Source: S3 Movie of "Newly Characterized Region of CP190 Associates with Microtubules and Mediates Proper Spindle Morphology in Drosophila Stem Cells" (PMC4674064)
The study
CP190 is a large protein found in the nucleus in interphase, where it is part of chromatin insulator complexes, and at centrosomes and the spindle in mitosis. The authors study its N-terminal part, a BTB domain followed by a linker, in cultured S2 cells, with purified protein and in flies. They used CRISPR to delete the linker (about residues 136-209) from the endogenous gene, giving the allele cp190ΔL.

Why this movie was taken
It is one of the live recordings of neuroblasts (neural stem cells) in brains dissected from third-instar larvae. This one is a mutant, cp190ΔL over a deficiency removing the cp190 locus; larvae carrying the TM6 balancer served as controls. The single grey channel is ubiquitously expressed GFP-tubulin, which labels microtubules; there is no separate DNA or centrosome marker. One panel, 47 frames. The printed clock is min:s relative to nuclear envelope breakdown (00:00), from -02:00 to 21:00, so about 30 s per frame. The scale bar is probably 5 µm (value given for the matching figure).

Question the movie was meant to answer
How do the microtubules, the spindle and its poles look and behave through mitosis in a neuroblast whose CP190 lacks the linker?

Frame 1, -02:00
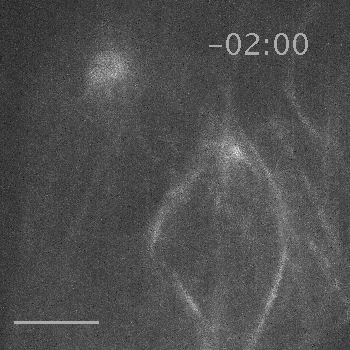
The subject is a larval brain neuroblast, a stem cell that normally divides asymmetrically to renew itself and bud off a small ganglion mother cell. As it enters mitosis, its two centrosomes normally recruit pericentriolar material, nucleate stronger asters and sit on opposite sides of the nucleus. Once the envelope breaks down, tubulin and microtubules reach the chromosomes, and centrosomal and chromatin-driven assembly together build a bipolar spindle. CP190 moves from chromatin to centrosomes and spindle at this time. Here the only CP190 lacks the linker, so the movie tests whether that segment is needed for focused poles and an ordered spindle.

Two minutes before the stated breakdown, the cell is probably in prophase. One focused aster sits at the tip of a lens-shaped region outlined by microtubule bundles that run down both flanks and converge again at the far end, where no aster is resolved. The region could be this cell's nucleus, but the control and the paper's other mutant recording show dividing neuroblasts with no such cage, while interphase cells beside the control one are outlined by similar arcs, so a neighbour is equally possible. A diffuse tubulin-rich spot about 8.5 µm from the aster could be the second centrosome, a little out of focus. So at least one centrosome is already organising microtubules without the linker, while the second pole remains unproven.

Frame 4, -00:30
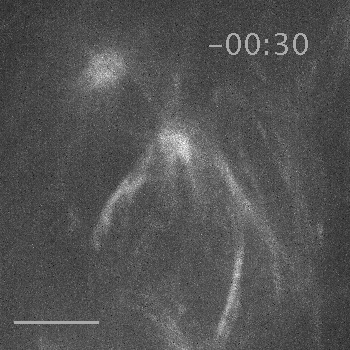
The aster is strengthening in the last minutes before the stated envelope breakdown: its tubulin-rich core grows brighter and broader, and short fibres fan from it over the lens-shaped region. This fits centrosome maturation, in which added pericentriolar material and γ-tubulin raise nucleation, and so this pole may mature without the CP190 linker, although better focus would also brighten it. The lens-shaped region stays tubulin-poor, as a nucleus or a cell lying beside this one would.

The aster and flanking bundles also move sideways together, the aster by just over 3 µm in 90 s, while the separate tubulin-rich spot holds its place. Fibres in the tissue beyond the flank shift the same way by roughly half as much, so part of this is the tissue on that side deforming, and dynein linking aster to nucleus need not explain it. The spot sprouts short rays at -01:30 and -01:00, making a real aster likelier, and the gap narrows from about 8.5 to 6 µm. It could be this cell's other centrosome, held at the cortex, or a neighbour's; the convergence at the far end still shows no aster.

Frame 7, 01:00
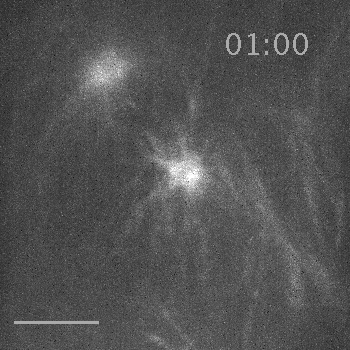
The aster is sharpening around the stated breakdown, but the cell does not yet show the tubulin entry that normally accompanies it. In the control, and in the paper's other mutant recording, tubulin fills a round region beside the poles at about 00:00; here no region between or beside the aster and the spot gains tubulin by 01:00. Breakdown may lie out of this plane, or come later than the clock says.

The bundles flanking the lens-shaped region do give way: the bright curved one on one flank is replaced by fainter, straighter fibres by 00:00, and the other weakens and splays outward by 01:00. A switch to shorter-lived mitotic microtubules would do this, and so would a different depth through the tissue. The core is now bright, with short rays all round, so this pole keeps its focus without the CP190 linker.

Between 00:30 and 01:00 the aster moves about 2.2 µm, mostly toward the lens-shaped region. The spot stays put, grows brighter and shows faint rays, which strengthens the case for a real mitotic centrosome, possibly this cell's second. Its gap from the aster reopens from 5.5 to about 7.5 µm, so the earlier narrowing was not steady. In the control the centrosomes were already about 11 µm apart at breakdown. No bipolar spindle is visible yet.

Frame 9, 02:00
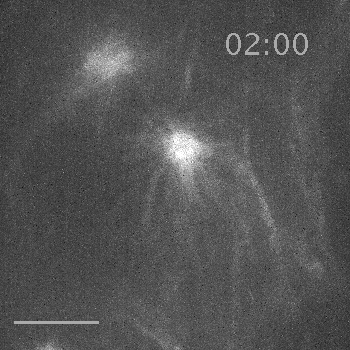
The aster keeps a strong core while its rays become uneven, but nothing yet shows it building a half-spindle. The core becomes rounder and brighter; the distinct rays on one side shorten by 01:30 and blur into haze by 02:00, while a short tapered bundle thickens on the side away from the separate spot. No bundle grows toward the spot. In the control the first spindle fibres run between the two centrosomes and bridge them by about 01:30, so if the spot is this cell's second centrosome, the bundle points the wrong way for early spindle assembly. A change of depth through the aster could produce the same asymmetry, and the remaining flank bundle is redrawn within a minute.

The aster retreats about 1.4 µm, reversing much of its last advance. A nearby fibre shifts similarly, so some of this is probably movement of the whole cell or tissue. The spot becomes more diffuse, leaving its identity open. Another tubulin-rich spot appears at the edge of the field; it could belong to a neighbour. One pole is clearly focused without the linker, but bipolarity remains unproven.

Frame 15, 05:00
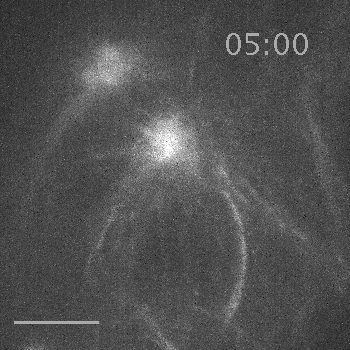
The pole still holds together five minutes after the stated breakdown, but there is no compact spindle. The tapered bundle thickens by 02:30 and fans out by 03:00, then the bright core vanishes at 03:30 and is back by 04:00. That is too abrupt for disassembly and rebuilding, so the aster probably left the focal plane. From 04:00 curved bundles again enclose a tubulin-poor oval about 9 µm wide, much as before the stated breakdown, so the loss of flank bundles in between was at least partly a change of depth. An intact cage five minutes after breakdown would be odd for this cell's own nucleus: either the oval belongs to a neighbouring cell, or breakdown has not yet happened.

One bundle curls inward at the far end, yet no second aster appears there. The separate tubulin-rich spot stays put and stays in view even at 03:30, with fibres trailing from it outside the oval; it is now only about 5.5 µm from the aster and remains the best candidate for the second pole. Without DNA or centrosome markers, I cannot call this a delayed or monopolar spindle.

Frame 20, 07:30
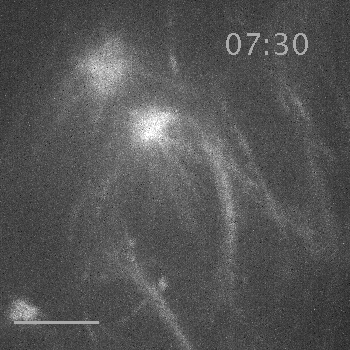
Tubulin begins to spread around the two tubulin-rich spots at 07:30, a possible sign that the spindle region is only now opening to it. The area beside the aster and the separate spot, steady near the cytoplasmic level up to 04:00 and creeping up afterward, brightens abruptly between 07:00 and 07:30, while the tissue further off does not. In the control a similar rise accompanies envelope breakdown, and a bipolar spindle follows within two minutes. So either assembly is late in this cell, or the stated zero is too early; refocusing onto a deeper haze is a third possibility.

The aster keeps a bright core, so its focus survives without the CP190 linker. Faint fibres fan from it over the tubulin-poor oval from 05:30, clearest at 06:00 and still present as haze at 07:30. Thicker bundles still skirt the oval: one flank's persists and broadens, while the other's comes and goes between frames, perhaps with focus.

The aster moves about 1.4 µm away from the oval, towards the nearly stationary spot, closing their gap to just over 4 µm, well short of the separation seen in the control at breakdown. At the far end a bundle lengthens without reaching an evident pole. The spot at the field edge lies some 13 µm from the aster with no fibres joining them, so a neighbour's structure is likely.

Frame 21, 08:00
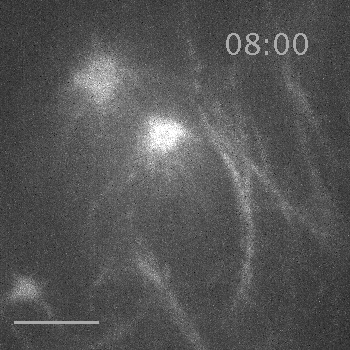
The haze of tubulin around the aster and the separate spot persists at eight minutes, so its rise at 07:30 was not a one-frame flicker, yet no bipolar spindle is visible. The aster's core becomes brighter and rounder within 30 s, through more nucleation or simply better focus, while the faint fan over the oval shrinks to haze beside the core. No lasting connection to chromosomes is evident.

The aster moves about 0.8 µm, partly reversing its recent retreat, and the bundles beside the oval shift sideways with it by a similar amount, so much of this is probably cell or tissue movement. The separate spot moves about 0.6 µm in a different direction. That does not decide whose centrosome it is, because the two poles of one cell need not move together; they remain under 5 µm apart.

The thick flank bundle now seems to run past the aster rather than into it, perhaps continuing as a faint fibre beyond. This weakens my reading that the pole's microtubules skirt the oval; some could be bundles in adjacent cells. The spot at the field edge moves about 1.3 µm, with a curved fibre beside it, but remains some 12 µm from the aster and unconnected.

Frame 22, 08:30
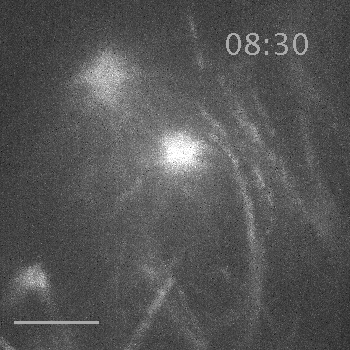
The two presumed centrosomes start to move apart, with the tubulin haze still lying around and between them. The aster shifts about 1.4 µm in 30 s, mostly away from the separate spot and toward the oval, while the spot shifts less than half a micrometre, so their gap grows from under 5 to about 6 µm. Pushing by antiparallel microtubules between the centrosomes or dynein pulling at the cortex could drive this. Bundles beside the pole also shift in the same general direction, so tissue movement may contribute to the aster's path. Its core is rounder and still bright, with only haze reaching over the oval.

The bundles beside the pole resolve into several roughly parallel strands. The nearest curves past the aster's shoulder without clearly ending in it, supporting the view that many are not spindle fibres. At the far end, a straight bundle at least 4 µm long appears across the fading earlier one; it probably slid or came into focus.

The spot at the field edge becomes cap-shaped, its fibres bending away from the aster, which favours a neighbour's structure. No bipolar spindle is resolved in this plane.

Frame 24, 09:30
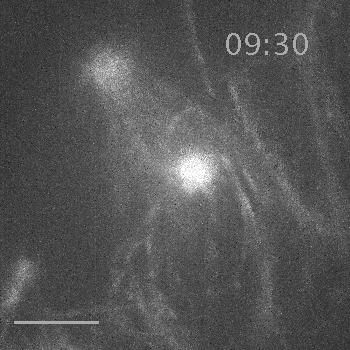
A spindle is probably starting to form between the aster and the separate spot: by 09:30 the haze that has surrounded them since 07:30 carries faint longitudinal fibres that bridge the two. The aster moves about 1.4 µm over the minute in two steps without splitting or losing focus, and the spot moves only about 0.5 µm, so the gap widens from 6 to nearly 8 µm. In the control a similar bridge forms between the centrosomes within 1 to 1.5 min of envelope breakdown, here about two minutes after the haze appeared. The spot is therefore likely to be this cell's second pole.

Microtubules still arch around both sides of the oval. A curved bundle appears on the flank opposite the thick one at 09:00, then persists as fainter, wavier fibres. The thick bundle now seems to end near the pole, though overlap could mimic attachment. Only faint fibres enter the oval, which stays darker than the haze, so it more likely belongs to another cell than to the nucleus where this spindle is assembling.

The spot at the field edge becomes a rod about 3 µm long, more like a microtubule bundle than a centrosome.

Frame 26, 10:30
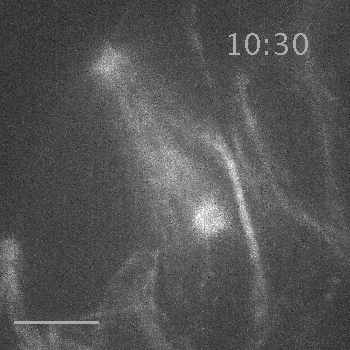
A bipolar spindle is now taking shape between the bright aster and the separate tubulin-rich spot, which makes the spot this cell's second pole. The haze joining them becomes a denser, elongated body with longitudinal streaks. The poles part from about 7.7 to 8.6 µm by 10:00 and 10.5 µm by 10:30, almost entirely because the bright aster moves. Kinesin-5 sliding of antiparallel microtubules or dynein pulling on astral microtubules could drive this, although a tilted spindle rotating into the plane would also look longer. In the control a similar body spans the poles by about 02:00, so here it appears some eight minutes later by the printed clock, but only about 2.5 min after the haze of 07:30. That makes spindle assembly itself look close to normal speed and throws the delay, or the error in the zero, onto the time before it.

Both poles hold together without the CP190 linker: the second becomes more compact, while the first dims but stays round. A thin fibre, probably astral, briefly projects from it away from the spindle.

The thick bundle now clearly passes beside the pole; the oval and its arching bundles more likely belong to adjacent cells.

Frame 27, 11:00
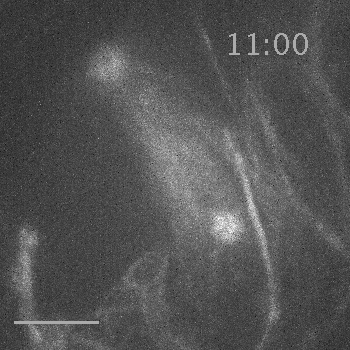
The spindle is still lengthening, with no sign yet of anaphase or cleavage. The poles part from about 11 to nearly 12 µm in 30 s, again because the bright aster moves while the second pole holds its place. This time the neighbouring bundles, including the thick one beside the aster, shift roughly 0.7 to 1.2 µm in a broadly similar direction, so the aster's displacement is largely shared tissue movement. The second pole not following could reflect its own opposing motion or local deformation.

The spindle body becomes wider and more even, with diffuse microtubules filling the side facing the thick bundle. This could be continued nucleation or recruitment of fibres, or the body tilting into focus. Both poles stay round without the CP190 linker, but the densest spindle streak now points beside the bright aster, which sits off its axis. That pole may be loosely attached, although a faint haze between them could be connecting fibres lying out of plane.

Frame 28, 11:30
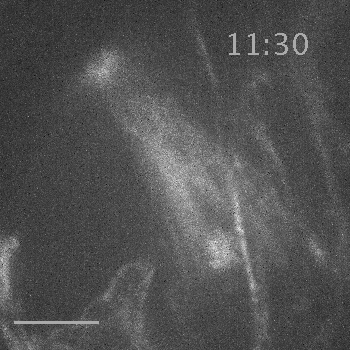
The spindle is still lengthening and becoming more ordered, with no visible central gap or furrow to indicate anaphase or cleavage. Its poles part from about 12 to 12.7 µm in 30 s. Neighbouring bundles shift about 1 µm together, but such shared movement cannot separate the poles, so sliding of antiparallel microtubules or pulling on the poles could contribute, as could tilt into the plane.

The spindle body resolves into a dense longitudinal bundle along one flank and fainter fibres on the side facing the thick bundle, with a darker cleft between them near the bright aster. The dense bundle now runs to the aster's edge, which weakens my suggestion at 11:00 that this pole is loosely attached. Some of the fainter fibres, however, seem to splay past the aster; they could be poorly gathered spindle microtubules or overlap from an adjacent cell.

The aster dims and becomes irregular, and the second pole becomes more angular. Both remain discrete without the CP190 linker, and one frame of changed shape could be focus rather than fragmentation.

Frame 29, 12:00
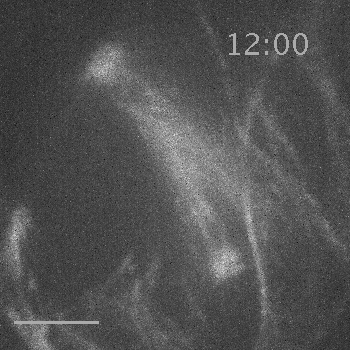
The spindle keeps lengthening, but its connection to the bright aster looks thinner. The poles part from about 12.5 to 13.4 µm, mostly because the bright aster moves about 0.8 µm along the axis, away from the second pole. The thick bundle beside it shifts chiefly sideways, so shared tissue movement explains little of this. Outward pulling on astral microtubules is possible, as is further tilt into the plane.

At the second pole, streaked fibres now reach the tubulin-rich core, making a well-joined half-spindle. Toward the bright aster, the dense bundle tapers to a thin strand and a dim gap precedes the core, while fibres on the other flank end near the thick bundle. This revives my 11:00 suggestion of a loosely attached pole, though connecting fibres could lie out of plane.

The aster becomes round again, so its irregularity at 11:30 was probably focus, not fragmentation. No central gap or furrow marks anaphase or cleavage.

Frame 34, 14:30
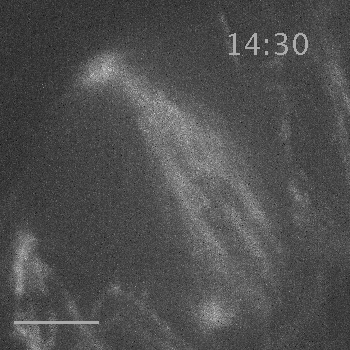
The spindle's two ends now look different: one half is gathered into its pole, while the other is splayed and partly detached from its centrosome. The bright aster moves about 3 µm outward and the second pole stays put, so pole separation grows from about 13.4 to 15.6 µm, fastest in the first minute. The spindle fibres do not keep up: several roughly parallel bundles, probably kinetochore fibres, end in a blunt front about 2 to 3 µm short of the aster, with only haze between. The aster stays single while it dims, so its centrosome appears intact. In the control, spindle fibres run without such a gap into both poles. Neuroblasts lacking Asp, which holds minus ends together near the centrosome, also show unfocused poles and detached centrosomes (PMC10047693). A similar failure to hold fibre ends, with cortical pulling drawing the aster away, would fit here, but one plane cannot exclude connecting fibres above or below, and one cell cannot tie the gap to the linker.

The thick bundle fades by 13:30 while the splayed fibres remain, so they belong to this spindle, not to overlap from a neighbour as I suggested at 11:30. The narrow dark slits between bundles are not an anaphase gap, and no furrow forms.

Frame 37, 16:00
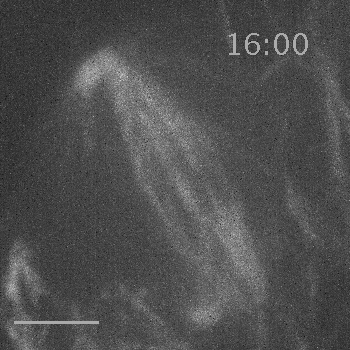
Pole separation has stalled, and the splayed half-spindle is partly closing on its centrosome without being properly gathered. The poles stay about 16 µm apart, drifting together by some 0.6 µm at the end, so net outward force on them may now be balanced. By 15:00 fibres on the inner flank reach close to the aster, and a haze still bridges them to it at 16:00, so I overstated a lasting detachment at 14:30. The thickest outer bundle still ends over 3 µm to one side, and the aster dims and flattens, perhaps through defocus. Microtubules can thus reach a pole lacking the CP190 linker, but focusing there remains poor.

At the second pole, the core becomes a curved bar over the last two frames and the spindle apex lies to one side, with faint fibres, probably astral, trailing from its outer end. This could be deformation of pericentriolar material or early displacement of the centrosome. Long bundles still cross the middle, with no clear anaphase gap or furrow.

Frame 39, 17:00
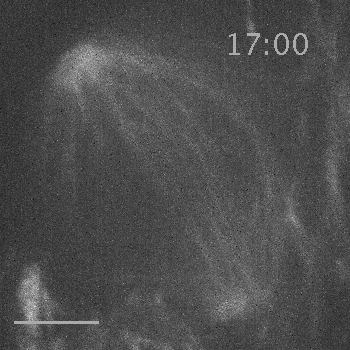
The neuroblast has probably entered anaphase. The dense bundles that made up the spindle thin at 16:30 and are almost gone by 17:00, leaving a few fine, outward-bowed fibres running much of the way between the two poles. Both poles stay in view, so defocus alone is an unlikely cause. Kinetochore fibres shortening toward the poles while interpolar microtubules persist would look like this, but without a DNA marker I cannot confirm chromosome separation.

The array widens from about 4.5 to over 6 µm and the poles part by nearly 1 µm, so elongation resumes. The second pole's curved bar broadens into a cap, and faint fibres, probably astral, extend about 6 µm from it, so displacement of that centrosome now looks less likely than remodelling. The splayed outer bundle fades toward the other aster, leaving a short arm beside it, so poor focusing without the linker does not block this transition. No furrow or central spindle is visible.

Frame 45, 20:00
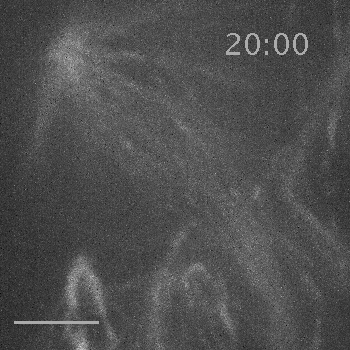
The neuroblast is probably in late anaphase and beginning cytokinesis, which supports my anaphase reading at 17:00. The outward-bowed fibres straighten from 18:00, and by 18:30 to 19:00 they draw together toward one side, then into a waist, as interpolar microtubules do when a furrow gathers them into a central spindle. Bundles in the neighbouring cell kink inward beside this waist from 18:30, and those on the opposite flank also move inward, as if filling an indentation. No membrane or myosin marker confirms a furrow.

The second pole opens into a broad aster with many rays by 19:00, while the other loses its distinct core at 18:30, leaving a dense microtubule band. Loss of focus or declining nucleation could explain this. By 20:00 the waist lies about 13 µm from the second pole but only about 5 µm from the other's last position, suggesting asymmetric division with the larger daughter around the second pole. Poor focusing without the linker therefore does not prevent this late reorganisation.

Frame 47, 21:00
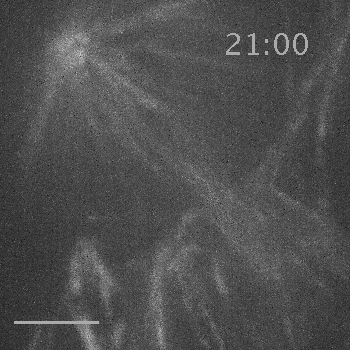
The neuroblast is probably carrying cytokinesis forward. The microtubules crossing the middle gather from a broad, hazy sheet into a narrow bundle by 21:00, then spread into a fan in the smaller daughter, as expected when a furrow compacts the central spindle. The neighbours' bundles on either side follow the indentation inward, and the gap between their kinks narrows from nearly 6 to about 4.5 µm, so I take this as furrow ingression. The waist stays nearer the smaller daughter, and a thick bridge remains, so abscission is not seen.

The second pole's aster, nearly 13 µm from the waist, tightens into a rounder core with fewer, more distinct rays. The other pole's core does not reappear.

So this cell kept two poles until at least 18:00 and reached an apparently asymmetric division without the CP190 linker, despite one poorly gathered half-spindle.

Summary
A neuroblast divides asymmetrically: two centrosomes and the chromosomes build a bipolar spindle, which then directs the furrow. In this cell, whose CP190 lacks the linker, a focused aster strengthened from -02:00 to 02:00 while a second tubulin-rich spot, the future second pole, stayed nearly fixed. The two came within just over 4 µm by 06:30 to 07:30. The cage-like oval beside the aster, visible until about 09:30, more likely belonged to a neighbour than to this cell's nucleus. Tubulin spread around both poles at 07:30, and a dense microtubule body joined them by 10:00 to 10:30.

The poles parted from about 10.5 µm at 10:30 to 15.6 µm at 14:30, mostly because the bright aster moved. Its half-spindle splayed short of it, then partly closed by 16:00. Dense bundles thinned at 16:30 to 17:00, probably anaphase. Remaining fibres drew together from 18:30 into an off-centre waist, which narrowed by 21:00, suggesting asymmetric cytokinesis.

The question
The movie answers partly. Without the linker, microtubules still form two compact asters, a bipolar spindle (10:00 to 16:00), a probable anaphase array (17:00) and a gathered midzone (by 20:00 to 21:00). The linker is therefore not strictly required for these steps in this cell. What differs from the TM6 control recording is the spindle's coherence: there, fibres run into both poles from about 01:30 until anaphase, whereas here one centrosome lies 2 to 3 µm beyond a blunt front of fibres at 13:00 to 14:30. The legend of the other mutant recording also notes a curved spindle and detached centrosomes, so linking centrosome to spindle looks like the weak step. One control and two mutant cells cannot give its frequency, fibres out of plane cannot be excluded here, and chromosome segregation and complete abscission are not shown.

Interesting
First, the aster separated from its half-spindle while staying single (12:00 to 14:30), then fibres reached close to it again. Centrosome attachment may be separable from nucleation, as in *asp* mutants, whose detached centrosomes still recruit normal γ-tubulin and Cnn (PMC10047693). I am moderately sure of the gap but unsure of its cause. Volumetric imaging with centrosome, Asp and kinetochore markers, in mutants and controls, would test it.

Second, one pole stayed almost fixed until anaphase while the other did most of the moving, and the fixed pole apparently went to the larger daughter with the stronger late aster. In wild-type neuroblasts the apical, daughter-centriole centrosome is tethered to the cortex and goes to the self-renewing cell (PMC7433902), so this asymmetry may survive here. I am fairly confident of the pattern, less of its polarity. Imaging aPKC or Bazooka with Centrobin would test it.

Third, probable anaphase came about 16.5 min after stated envelope breakdown, against about 7.5 to 8 min in the control recording, 22 min in the other mutant, and mitotic exit at about 6 to 7 min in other wild-type neuroblasts (PMC4660220). Nearly all the extra time here precedes the spindle: from the tubulin spread at 07:30 to anaphase took about 9 min, close to the control's pace from breakdown. Late centrosome separation, late spindle assembly or a zero set too early would each give this, and none needs a checkpoint delay in metaphase; my confidence is low. A nuclear import marker, histone and Mad2 would separate them.

